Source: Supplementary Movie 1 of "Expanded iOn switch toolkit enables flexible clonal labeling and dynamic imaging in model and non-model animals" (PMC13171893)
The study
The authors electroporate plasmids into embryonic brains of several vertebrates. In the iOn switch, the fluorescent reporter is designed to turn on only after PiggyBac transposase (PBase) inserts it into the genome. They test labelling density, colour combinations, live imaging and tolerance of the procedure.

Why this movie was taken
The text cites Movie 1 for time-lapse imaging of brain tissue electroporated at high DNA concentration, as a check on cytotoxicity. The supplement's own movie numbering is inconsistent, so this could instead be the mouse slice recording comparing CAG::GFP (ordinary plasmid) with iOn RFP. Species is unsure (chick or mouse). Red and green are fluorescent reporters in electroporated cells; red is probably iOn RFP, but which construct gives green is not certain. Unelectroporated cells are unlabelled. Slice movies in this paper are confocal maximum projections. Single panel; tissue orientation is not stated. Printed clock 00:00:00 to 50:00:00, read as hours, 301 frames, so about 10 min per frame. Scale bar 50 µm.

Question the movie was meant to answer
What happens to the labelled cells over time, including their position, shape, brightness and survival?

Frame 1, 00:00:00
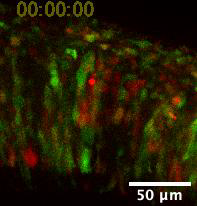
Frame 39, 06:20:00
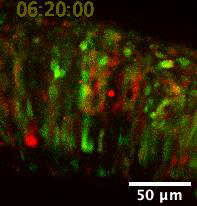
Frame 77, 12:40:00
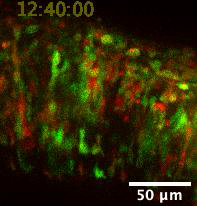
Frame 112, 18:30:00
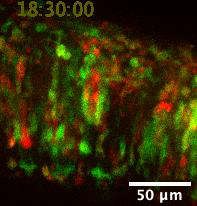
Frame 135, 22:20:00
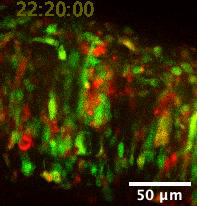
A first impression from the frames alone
The zone of cells lying along the wall deepens and replaces radial order. Seen: at the start, flat or tangential profiles fill only a thin strip under the presumed pial surface, and radial columns reach almost up to it. By about 41-50 h, oblique and tangential GFP and RFP cells fill most of the outer half, while the inner half stays radial. By eye the tangential zone grows from about 20 µm to about 60 µm deep. Inference: this could be a growing mantle of young neurons that turn from radial to tangential, or neurons losing radial guidance in culture. The notes follow single tangential cells but not this advancing transition, which may matter more for tissue health than single-cell survival.

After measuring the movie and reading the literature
Outer non-upright cell layer thickens in chick slice
In one chick forebrain slice filmed for 50 hours, the outer layer where cells no longer stand upright roughly doubles in depth while the inner half stays in upright columns, which fits normal build-up of the young neuron layer, although a culture effect or a depth shift could not be tested.

What cannot be tested comes first. There is one slice, shown as a maximum projection, with no depth stack, no cell-type marker and no untreated or low-DNA control. The cause is therefore inferred.

The forebrain wall has an inner zone of upright progenitors and an outer mantle of young neurons. The first reader saw the outer, non-upright zone deepen. That holds. The boundary stays near 25-30 µm for about 16 h, then moves inward to 55-65 µm by 50 h; radial order at 25-60 µm falls in 3 of 3 thirds of the field, in both colours and at three smoothing scales. In thinned samples, sideways profiles at 20-40 µm rise from about 6 of 18 to 16 of 21, and at 40-60 µm from about 3 of 29 to 11 of 26, with no such rise deeper. Brightening, clipping, blurring or frame-wise maximum projection of early frames does not imitate this.

Movement changes too. At 20-40 µm it turns from mainly radial to mainly tangential; at 40-60 µm from radial to no preference; below 60 µm it stays radial. So the outer cells still move and the inner half keeps its order, which argues against general damage.

Several results narrow the claim. Late red signal has no preferred direction, and late profiles at 40-60 µm are 36% tangential and 34% radial. The new zone is mixed, with a sideways bias, rather than cleanly tangential. The front is smooth only when pooled: the middle third changes late and abruptly. No cell was tracked unbroken through a turn; the picture sheets do not establish it.

Fig. S4 identifies the film: chick, three iOn plasmids at E4, slice at E7, with a box matching frame 1 and the convex outer side up. The paper uses it for survival only. Its fixed E6 and E7 sections show the same two zones without comment.

The likely explanation is ordinary mantle growth, at about 65%. Quail pallium fills roughly outside-in, radial fibres curl in the neuronal layer in slice and in vivo, and migrating neurons are multipolar. Chick tracing finds long-range settling of pallial neurons to be radial, with subpallial interneurons crossing the mantle; local sideways movement is compatible with that. A depth shift (15%) or a culture effect (12%) remains possible.

What is left as new is a live measurement, in one slice, of the radial zone retreating. It was not found in the searches. Interest is modest.

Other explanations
(1) Slice flattening, sinking or focal drift brings another depth into view: about 15%. For: brightness nearly doubles, fine detail falls slightly, only a maximum projection of one slice. Against: upper edge nearly fixed, change in 3 of 3 thirds and both channels, direction of motion changes as well as shape, and blur or brightening does not imitate it. The blur test does not exclude a true change of depth. (2) Loss of radial guidance from culture or high DNA: about 12%. For: 50 h in culture, 16 h delay, no untreated slice; a mixed rather than aligned outer zone would also fit. Against: inner radial order kept, cells still moving, paper's 96.6% viability, same layout in uncultured fixed brains. A partial effect on speed cannot be excluded. (3) Immigrants from outside the field, such as subpallial interneurons that occupy all mantle depths from E7 (PMC5770341): about 6% as main cause. For: at 20-40 µm late, 24% of patches move left and 16% right, a slight bias. Against: small net flow, and electrodes targeted pallium. (4) Display or processing artefact: about 2%.

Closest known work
Nearest: PMC2175532 (passages opened), quail pallium. Same: migrating neurons are multipolar, radial fibres curl or mesh in the neuronal layer in slice and in vivo, later-born cells lie deeper (roughly outside-in). Differs: fixed time points, no live advancing boundary; tangential migration rarely seen from dorsal, lateral and ventral pallium. PMC5770341 (passages opened), chick E4 electroporation: pallial neurons settle locally by radial migration, subpallial interneurons spread tangentially through the whole mantle depth by E7. Differs: long-distance lineage tracing, not local movement. PMC4231986 (abstract only): mammalian multipolar neurons move sideways, up and down. PMC4408843 (abstract only): mouse hippocampal migration. Left as new: a live, measured retreat of the radial zone with a matching change in direction of movement, in one slice.

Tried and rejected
Threshold-based ventricular edge was unreliable once bright cells filled the bottom, so wall thickness was not measured. First structure-tensor run failed on an array-axis error and was redone. First flow measure included slice drift; repeated with drift subtracted and edge hits removed. A strong net tangential stream was looked for and only a slight leftward bias found. Mouse movie as a negative control: too different and the measure too coarse to count. Boundary per third is noisy, with outliers, so thirds are judged by band means. The Spearman 0.90 over time blocks is not used as a significance test because blocks are not independent.

